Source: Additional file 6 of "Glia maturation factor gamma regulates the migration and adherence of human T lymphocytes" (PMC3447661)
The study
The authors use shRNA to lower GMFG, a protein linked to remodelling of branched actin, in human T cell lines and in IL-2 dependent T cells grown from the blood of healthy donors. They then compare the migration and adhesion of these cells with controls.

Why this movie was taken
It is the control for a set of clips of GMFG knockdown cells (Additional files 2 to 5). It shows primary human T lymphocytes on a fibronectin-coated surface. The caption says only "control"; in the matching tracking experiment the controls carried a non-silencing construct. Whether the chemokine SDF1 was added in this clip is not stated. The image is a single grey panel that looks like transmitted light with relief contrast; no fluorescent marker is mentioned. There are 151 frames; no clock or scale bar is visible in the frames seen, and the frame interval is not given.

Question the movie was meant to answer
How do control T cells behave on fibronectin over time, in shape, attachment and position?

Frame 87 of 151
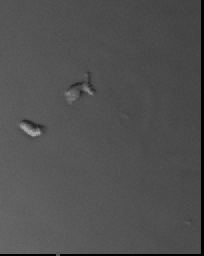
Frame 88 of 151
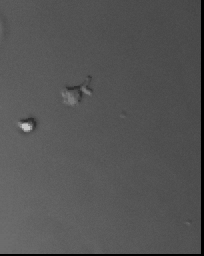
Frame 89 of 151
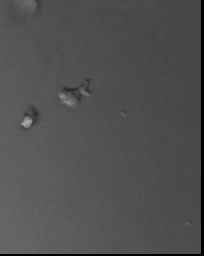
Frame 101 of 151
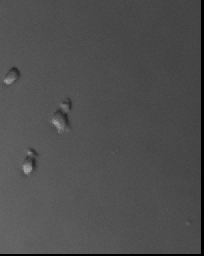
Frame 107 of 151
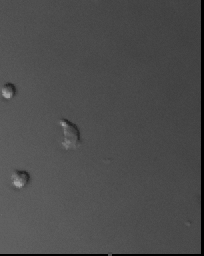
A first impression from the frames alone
Rear attachment may set direction: anchored rears lie upstream of their bodies, while a freely swinging tail trails downstream of an upstream crawler. In the sampled frames the middle cell's knob, strand or taper stays on the upstream side of its body. The lower neighbour's knob at 101-103 does the same, and both cells travel with the drift. The side-edge cell shows the reverse. Its thin tail points to one downstream side at 144, the other at 146, and back at 148-151, while the body gains ground upstream at 144-148. In other work on T cells under flow, a detached uropod acts as a wind vane that turns the front upstream (Valignat et al. 2014). The inference is that, in this weak and probably unintended flow on fibronectin, a gripped rear leaves the body hanging downstream, while a lifted rear allows upstream steering. The notes describe both tails but do not link them to drift direction. Only one upstream cell is seen, so chance is possible.

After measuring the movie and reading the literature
T-cell tails trail the cell's own movement
In a slow unintended current, one T cell kept its rear knob upstream while moving downstream and another briefly crawled upstream with its tail behind it, but the movie cannot show that gripping or releasing the rear set either direction, and that idea is already published.

The first reader proposed that a T cell whose rear grips the glass hangs downstream in a weak current, while a loose rear allows upstream steering. What decides this, contact of the rear with the glass and a reversal of flow, cannot be tested here. The geometry is partly there; the cause is untested.

The current looks real. A speck stays almost fixed while a round cell drifts down at about 1.9 px per frame and debris somewhat faster.

One middle cell kept its knob upstream in 86 of 86 frames. The knob was not permanently anchored: it travelled 143 px down while the cell centre travelled 146. It did pause four times for 5-6 frames, which the drifting round cell never did, so brief gripping is possible.

One side-edge cell moved upstream about 20 px in frames 145-149. Its tail swung across the downstream side and then its tip hardly moved. That is one cell for a few frames.

The simplest account is that a tail lies behind a moving cell. While the middle cell moved down-left in frames 19-61, its rear angle followed the reverse of its own motion in 33 of 33 frames against image-up, and in 29 of 33 against the tilted early current. Later, in 66-151, the preference was weaker: 50 of 76 frames against image-up, 43-44 of 76 against debris-based directions. With the shortest window it vanished, at 7 of 14 separate blocks, and flow did better in sideways frames. In the upstream cell, straight downstream was nearer the tail in 4 of 6 frames. So polarity is the likelier account, but flow is not excluded.

Protrusions also turn by large angles in two knockdown clips where attached cells barely drift. Turning therefore need not reflect this current, although genotype differs and the protrusion may not be a uropod.

The source paper reports failed detachment, stronger adhesion and tail-biased beta1 integrin in knockdown cells, not flow or tail angle in the parts read. The proposed rule is in print: a review describes upstream T cells as front-attached and rear-loose, downstream cells as the reverse, with a wind-vane uropod, and adhesion mapping supports it. Only fibronectin and an accidental current would be new, and one upstream cell is too little to claim it.

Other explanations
1. Transient rear grip or drag, body pushed downstream (about 28%; can coexist with polarity). For: four knob holds against none in the round cell; thin strand. Against: knob net travel equals body travel; holds are 5-6 frames; contact not visible.
2. Loose rear acting as wind vane in the upstream crawler (about 6%). For: tail stays in the downstream half in 144-151 and swings; downstream is nearer than reverse motion in 4/6 frames. Against: one cell, about 5 frames of advance; tail tip then nearly still; knockdown protrusions also turn with little drift, 6/33 turns over 45 degrees in S3 and 4/30 in S5, though genotype differs and the protrusion may not be a uropod.
3. Stage drift (about 1%). Against: speck nearly fixed while objects move at different speeds and in opposite directions.

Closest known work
Nearest: PMC10651737 (opened in passages), a review giving the same rule: Hornung et al. 2020 report upstream cells attached at the front and detached at the rear, downstream cells the reverse; Valignat et al. 2014 propose the wind-vane uropod. Differs: ICAM-1/VCAM-1, controlled shear.
PMC8058417 (opened in passages): in live human T cells VLA-4 adhesiveness is higher at the rear and LFA-1 at the front, supporting that model. Differs: beads and ICAM-1/VCAM-1, not fibronectin.
PMC6527389 and PMC5741619 (abstracts only): upstream on ICAM-1, downstream on VCAM-1.
Hornung 2020 and Valignat 2014 were not opened. Left as new: only fibronectin with a weak accidental current, in one upstream cell.

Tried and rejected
Automatic debris linking gave mostly noise; debris C track discarded. First knob tracker failed after frame 62: only 19-61 of it is used, 66-151 comes from the seeded tracker with overlay. Lower-neighbour tips not used. S2 and S4 gave too few elongated frames (8 and 9). Stage drift rejected. Image-up as the only flow reference was replaced by debris-based references as a check.

